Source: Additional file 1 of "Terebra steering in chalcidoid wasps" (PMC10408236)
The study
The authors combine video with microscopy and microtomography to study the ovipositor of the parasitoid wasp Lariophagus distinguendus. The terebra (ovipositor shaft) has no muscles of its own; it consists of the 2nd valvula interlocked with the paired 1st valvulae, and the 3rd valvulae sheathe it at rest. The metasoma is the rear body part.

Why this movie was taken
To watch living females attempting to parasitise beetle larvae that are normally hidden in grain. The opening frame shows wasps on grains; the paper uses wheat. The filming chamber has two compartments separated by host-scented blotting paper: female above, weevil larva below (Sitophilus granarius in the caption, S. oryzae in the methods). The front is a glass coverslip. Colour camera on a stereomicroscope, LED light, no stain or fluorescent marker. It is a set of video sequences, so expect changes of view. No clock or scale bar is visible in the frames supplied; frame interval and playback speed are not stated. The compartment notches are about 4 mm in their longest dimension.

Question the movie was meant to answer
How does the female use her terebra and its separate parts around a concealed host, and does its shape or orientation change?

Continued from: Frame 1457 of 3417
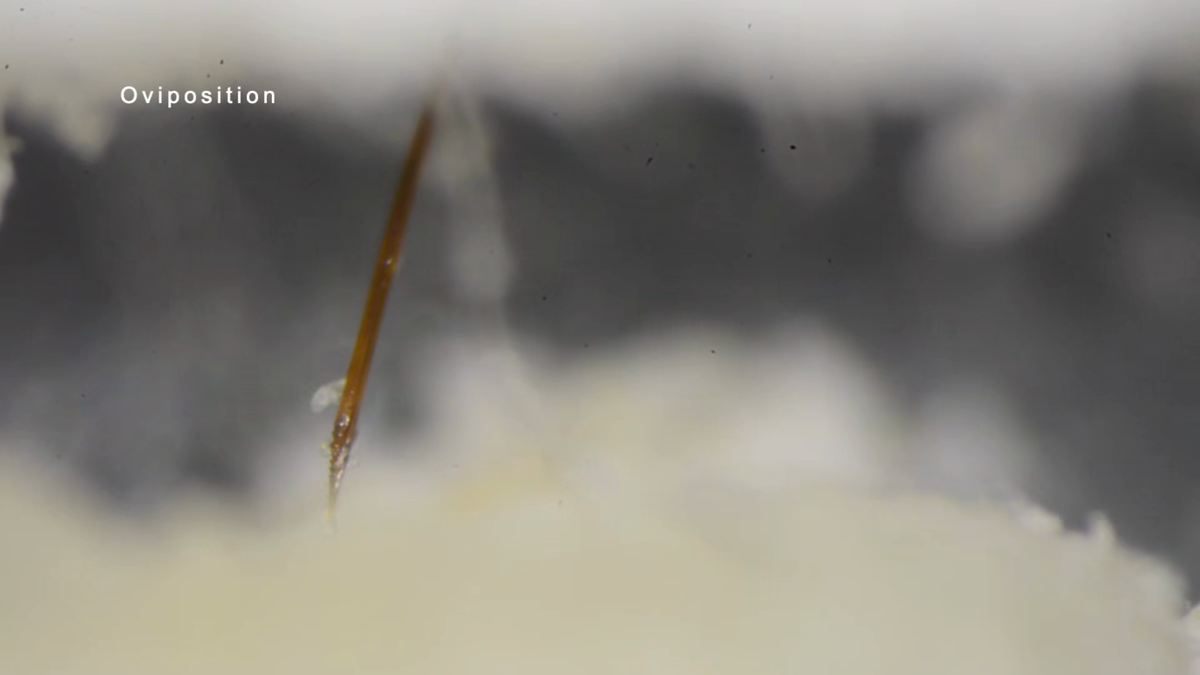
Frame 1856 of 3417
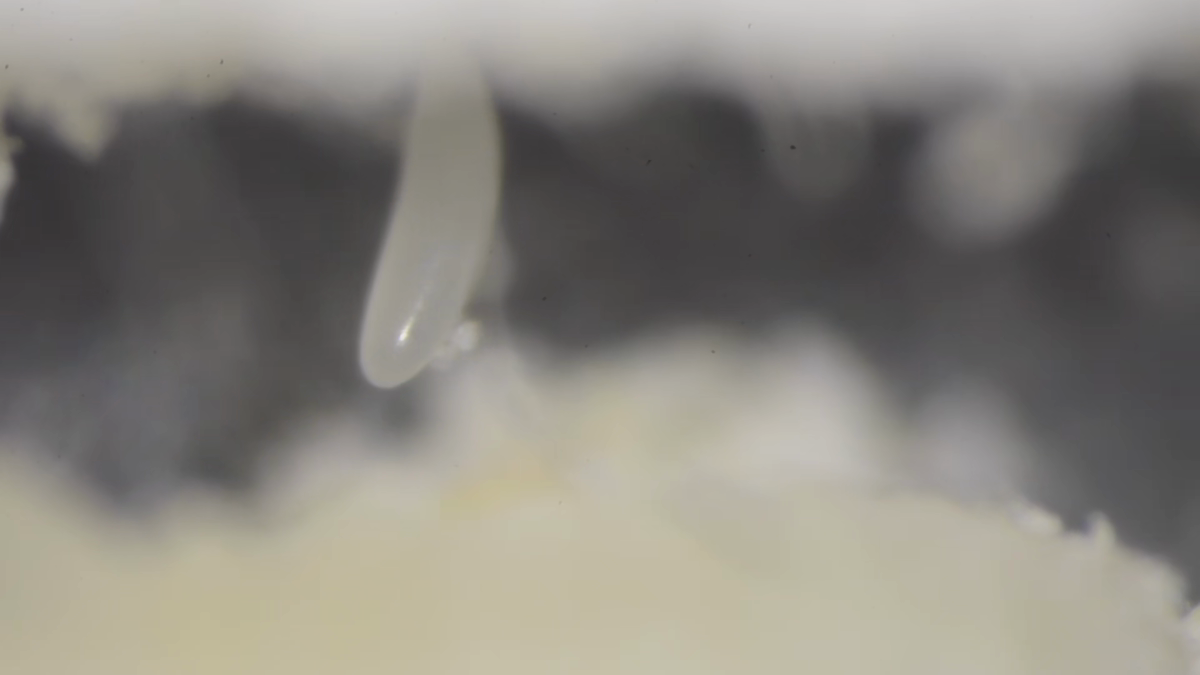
The female lays an egg through her terebra, and it leaves the side of the shaft well above the tip. She first draws the tip back slightly, then lowers it again. A clear, rounded lobe bulges out partway up, on the side facing the pale hump, and swells into a body several times wider than the shaft, still tapering to it. The egg's soft shell probably lets it be squeezed thin in the canal and refill outside as its contents flow through. It probably parts the 1st valvulae, with their alternating slides driving it along, though neither can be resolved. This side exit makes an egg a less likely source of the earlier tip bleb.

She then withdraws the shaft past the egg, which becomes a smooth, elongated body hanging from the exit hole. Finally it rises and bends, its upper end blurring into the paper. It probably sticks to the retreating terebra and is dragged up, so it is not yet on the host. The larva stays still.

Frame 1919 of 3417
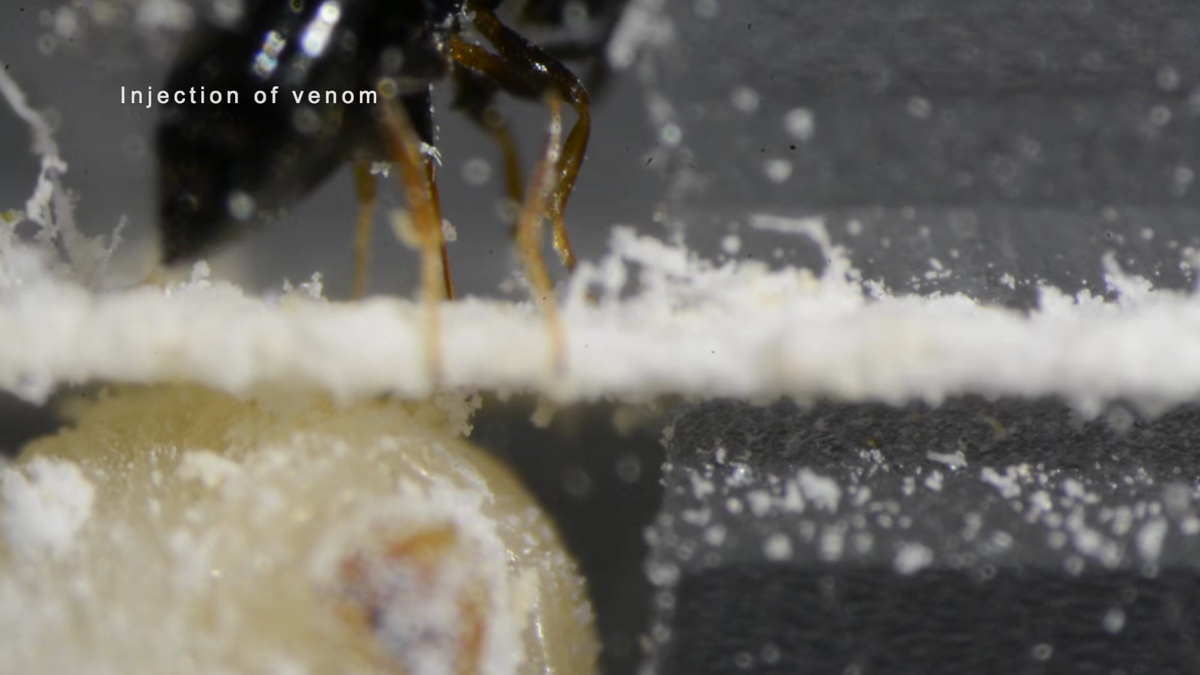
The female has disengaged from the paper, leaving her egg suspended beneath it. After a cut to the whole chamber, her metasoma is nearly level, its ventral wedge gone and no terebra exposed, so the shaft is probably sheathed again. She steps forward and turns while the plump egg stays still beneath the paper, its lower end beside or touching the larva. This corrects my last note: the retreating terebra may have pulled the egg upward, but the paper now holds it. In a grain's snug cavity, an egg would probably land on or close to the host. The larva remains motionless, consistent with paralysis.

A new sequence, captioned for venom injection, shows a female with her metasoma tip lowered to the paper. A straight, thin amber line beside her leg is probably the terebra entering directly above a larva almost touching the paper. This short gap could allow stinging as soon as the tip emerges, but the puncture is hidden and venom cannot be seen.

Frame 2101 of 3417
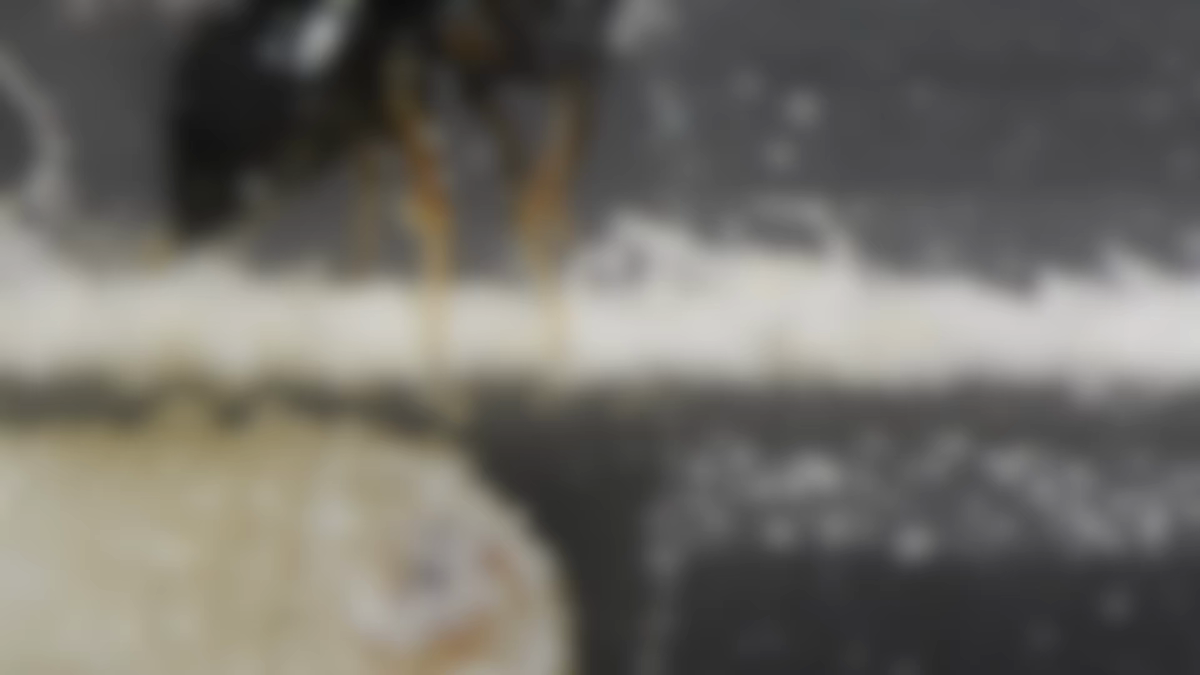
The female now pushes her terebra through the paper and bends it toward the host. The shaft emerges almost straight beside the larva, slanting slightly toward her head, then arcs rearward until its tip meets flakes at the larva's surface. The lower end turns some 30 to 40° from the line of its top, about as strongly as in the earlier reaches over the first larva. Above the paper it stays nearly upright, so metasomal tilting alone does not explain the arc. Sliding the 1st valvulae against the 2nd probably bends it, although pressure from the host or paper could add to the curve. The shaft later shortens, straightens and swings back headward, with a flake on its tip, as her metasoma lowers.

Meanwhile the larva sinks away from the paper, then shifts its head and body away from the shaft. It was probably still mobile and evading the sting, though pushing or omitted time could contribute. Contact is plausible, but neither puncture, venom transfer nor paralysis can be confirmed. The final blur is a transition and hides the outcome.

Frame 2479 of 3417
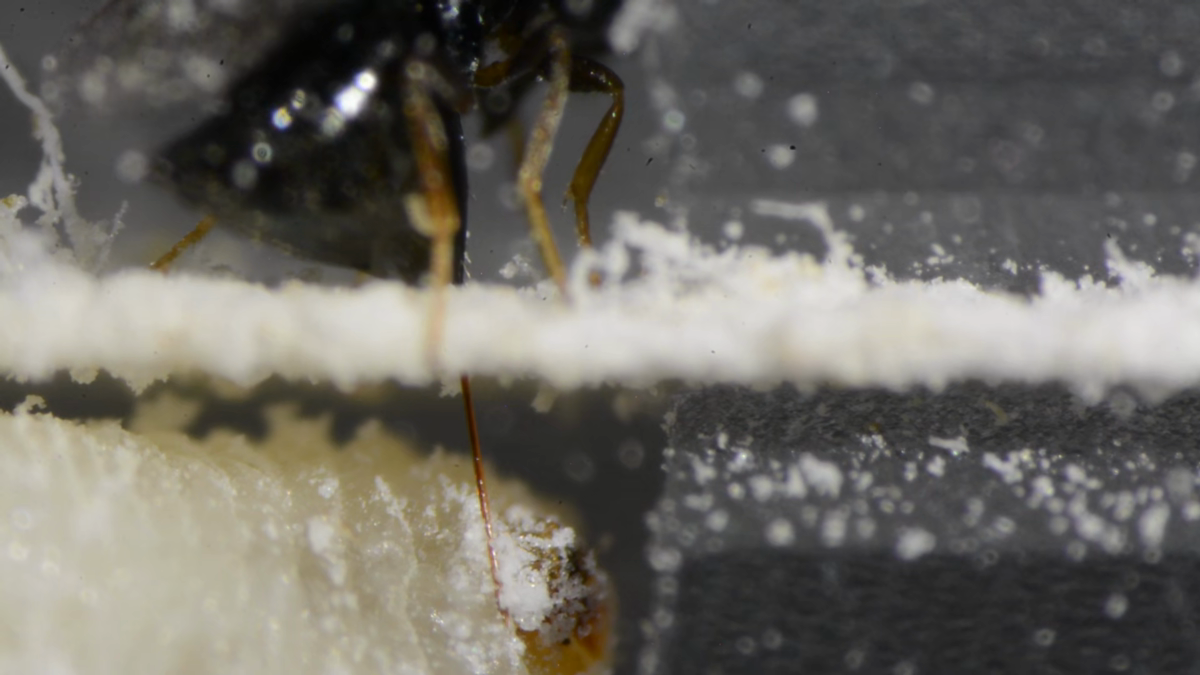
The female searches around the larva's front end with a strongly bent terebra, then brings it onto the body just behind the head capsule. In a new sequence captioned for host assessment, she taps near the host's front with a flake-tipped shaft, then reaches headward past it. There the shaft swings far out toward the chamber wall, carrying a large flake with it. After a retreat she reaches past the front a second time, and the shaft leaves the paper steeply and then arcs outward over the larva. Sliding valvulae probably add this bend to the tilt of her metasoma, since little touches the shaft in the open gap.

She then draws it back and extends it on a steeper, nearly straight line to a flake-covered patch of host surface. Her metasoma sinks until the ventral wedge meets the paper, so body lowering again probably supplies much of the depth.

The larva changes pose between these reaches, its back sloping down and its brown head capsule turning into view, which makes full paralysis unlikely at that point. A shift in focus leaves a cut possible. The tip is probably at or in the cuticle, but the flakes hide any puncture, and venom transfer cannot be seen.

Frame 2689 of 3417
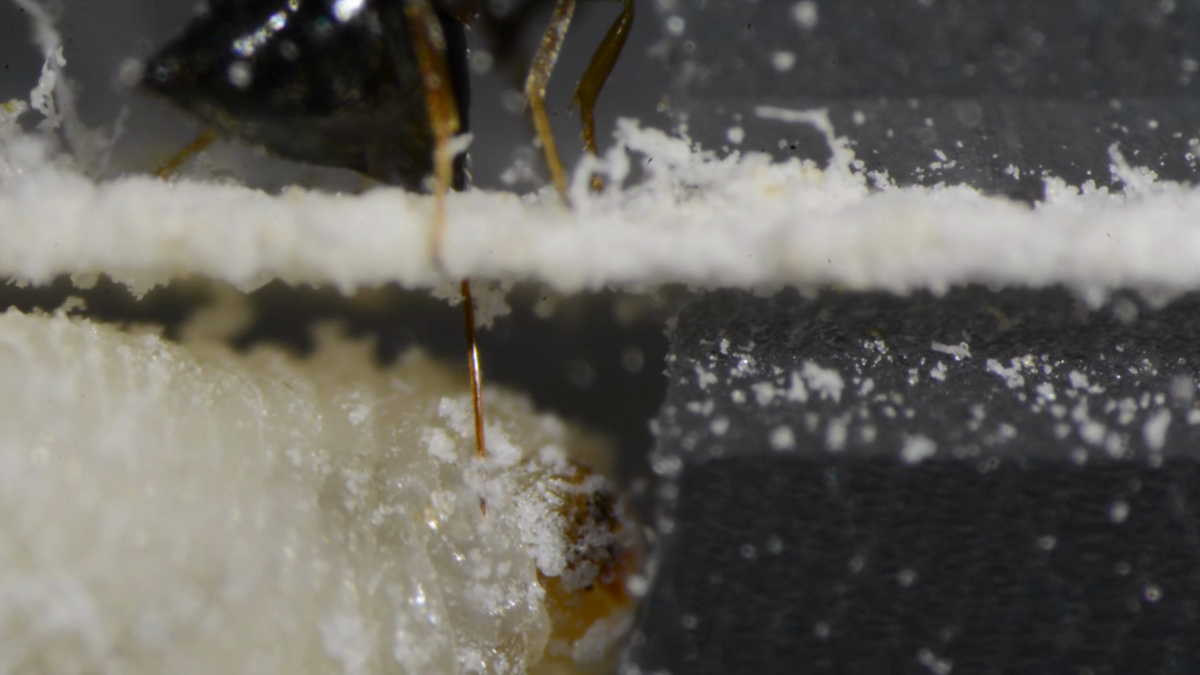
The female sweeps her terebra back and forth over the larva's front end, bending it both ways, then drives it down behind the head capsule. After a blurred cut, with her feet planted and the exit hole unchanged, she makes three rearward reaches separated by two headward ones before bringing the shaft almost upright. On a headward reach it bows toward the head capsule; on the last rearward reach it leaves the paper almost vertically and then turns sharply back along the body. Her metasoma shifts its tilt too, so she probably combines pivoting at the hole with curvature from sliding the valvulae; contact with the host could add to the arc.

The larva is clearly mobile during most of this. Its head capsule shifts and turns by up to about half its own width while the paper stays fixed, then becomes motionless during the last rearward reach.

Finally her metasoma sinks to the paper as the shaft lengthens, straightens and loses its flakes, and the larva no longer responds. The timing fits venom taking effect, but no injection is visible. The shaft's last stretch looks fainter against the host, perhaps seen through translucent cuticle, though flakes could veil a tip still outside.

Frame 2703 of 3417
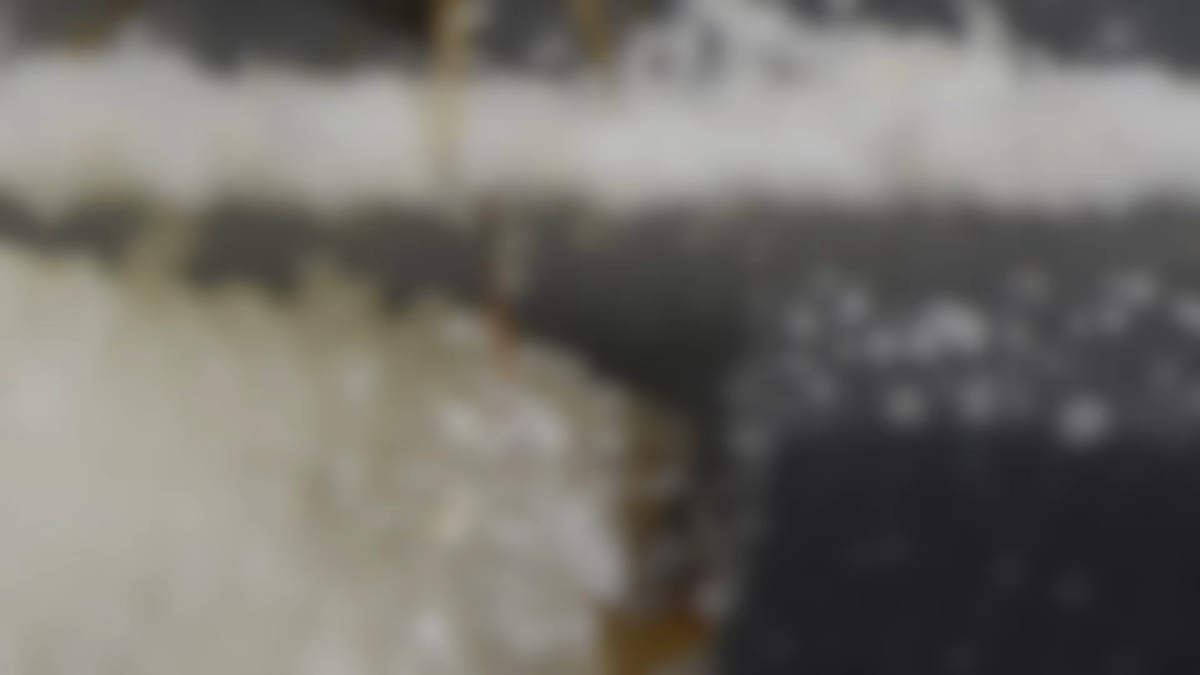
The female probably keeps her terebra on the larva behind its head capsule, holding the site she has just reached and not resuming her search. A blurred change to a closer view makes this only tentative, and time could have been omitted. An amber line still runs from the same part of the paper across the gap to the host's front end, and her nearest leg stays planted beside the exit hole. The larva keeps much the same pose, with its head capsule facing the same way and no obvious recoil.

A steady hold would suit venom injection, in which fluid is driven down the canal between the valvulae, but a pause to sample the host with tip sensilla is equally possible. The line now fades soon after it crosses the host's outline, higher than before. Defocus alone could cause this, so neither withdrawal nor deeper entry can be inferred, and venom transfer and paralysis remain unshown.

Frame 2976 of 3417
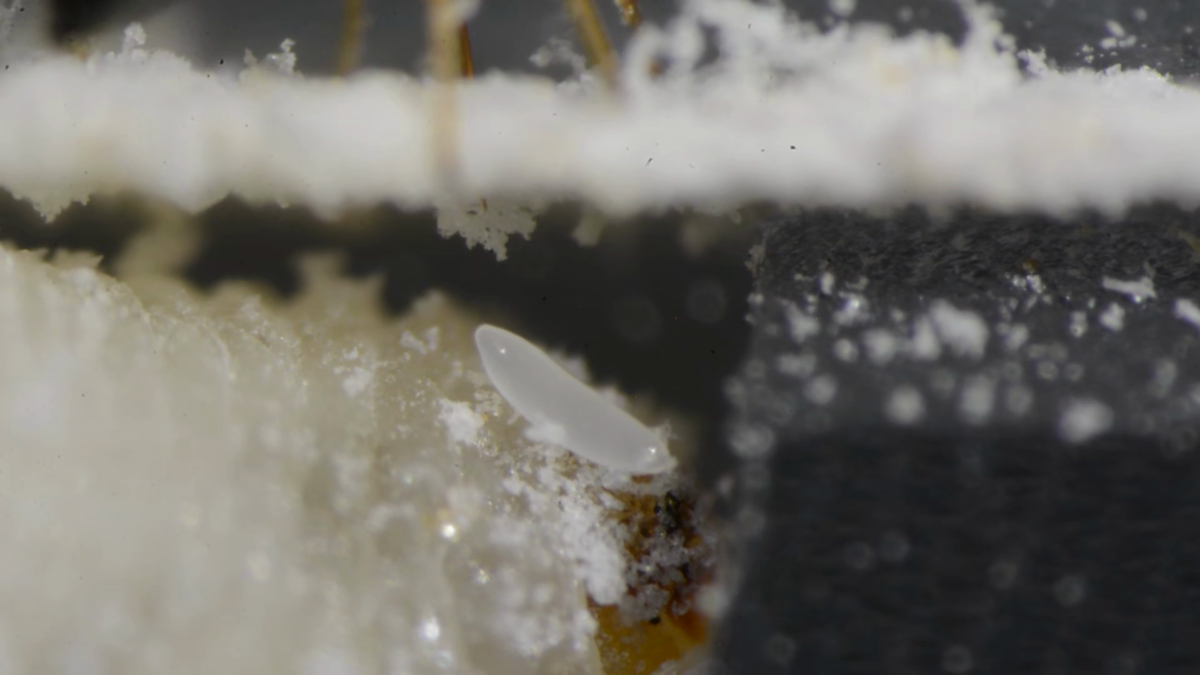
The female lays an egg on the host, just behind the head capsule, so the hold in my last note was probably the start of laying, not stinging. Her shaft first lies with its tip among the flakes on the larva. A clear lobe then bulges from its headward side, above the tip, and swells fast while the tip stays below it, repeating the side exit seen earlier. The egg's contents are probably flowing out through a narrow neck into a pliable shell.

As the egg lengthens, she draws the shaft up, carrying the attached flakes with it. A fine amber edge stands off the shaft beside the egg's neck, possibly a 1st valvula pushed aside, though sliding cannot be resolved. The tip leaves the egg's upper end last, then retreats to the paper.

This time the egg stays on the host, where a hatchling could feed directly. The larva holds its pose throughout, consistent with paralysis.

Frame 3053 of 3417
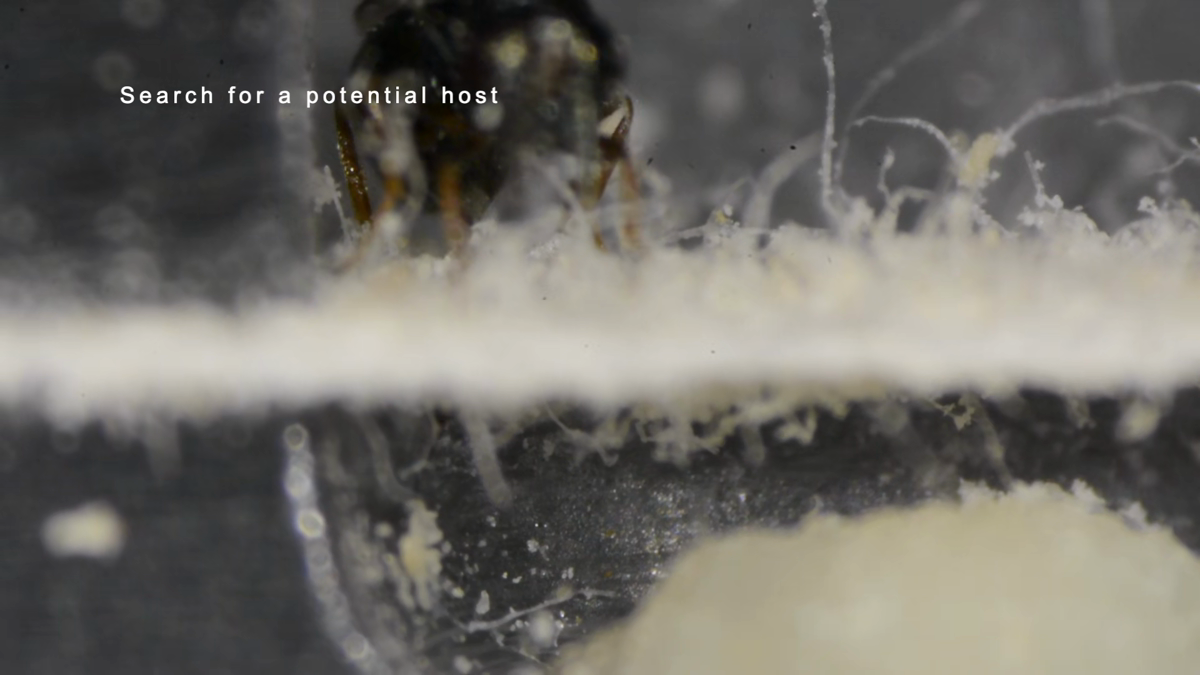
The newly laid egg rests where it was placed, on the host just behind the head capsule, plump and smooth with a tapered upper end. It neither slips nor sags, so its shell probably regained its shape soon after filling and clings to the larval cuticle. The larva holds its pose beneath it, again consistent with paralysis, and the female's legs stay planted above with no new probe.

After a fade, the movie starts again at an earlier stage, captioned as host search. A female stands over the edge of the compartment, legs among the paper fibres, beside rather than directly above the larva's highest part. She is probably sampling host odour in the paper; in related wasps antennal drumming guides this, but her antennae cannot be resolved. No terebra is visible below; the strand from paper to host is pale and irregular, probably fibre, and its change in sharpness is refocusing. The larva's outline holds steady in this brief view, too short to judge whether it is paralysed.

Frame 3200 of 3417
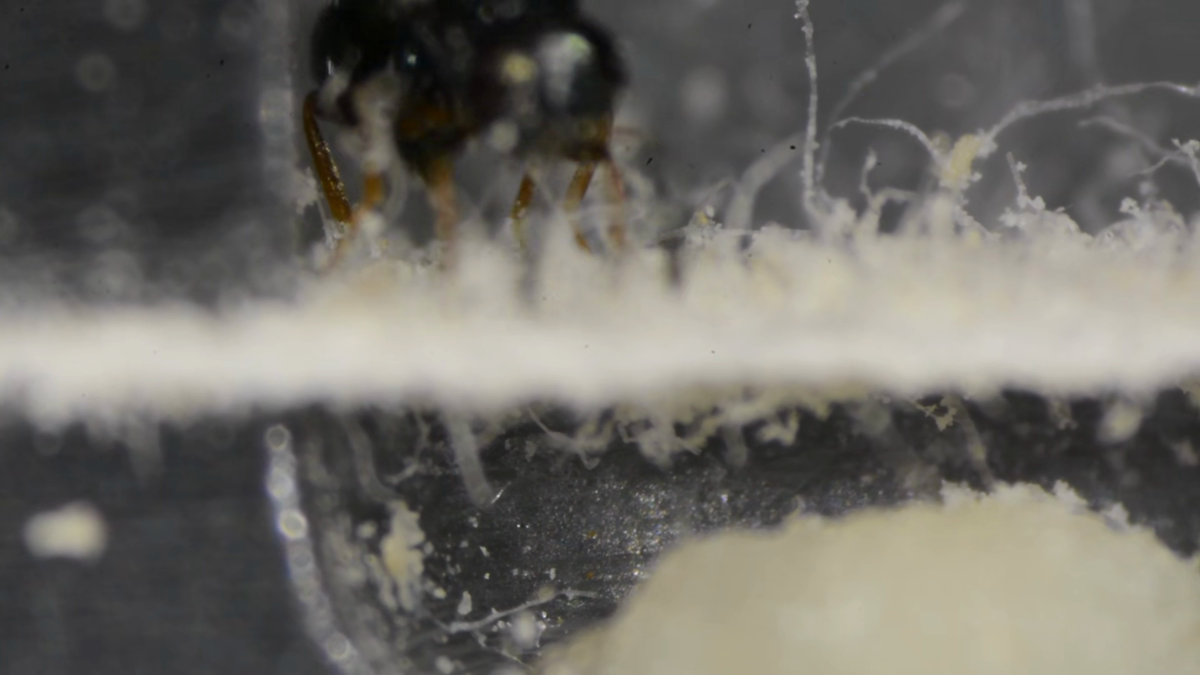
The female searches the hidden space with her terebra itself, adding touch to any sampling of odour above the paper. As her ventral wedge presses toward the fibres, a short dark stub shows below the paper and is withdrawn, then a faint amber trace appears low under the paper, angled toward the larva. The shaft next reaches almost upright and long into the empty space near the chamber wall, shortens and extends there several times, and later slants toward the host in longer, fainter reaches. It returns to a shorter, nearly upright position before it is withdrawn.

Her planted legs suggest that she redirects the shaft from much the same spot, by tilting her metasoma and probably by bending through sliding valvulae. Missing the larva and changing direction fits a tactile search, with tip sensilla as likely detectors. No contact is clear, and the larva's outline holds.

Finally the wedge disappears and her metasoma is held clear of the paper with no shaft visible below, so she has probably withdrawn, perhaps to drill elsewhere.

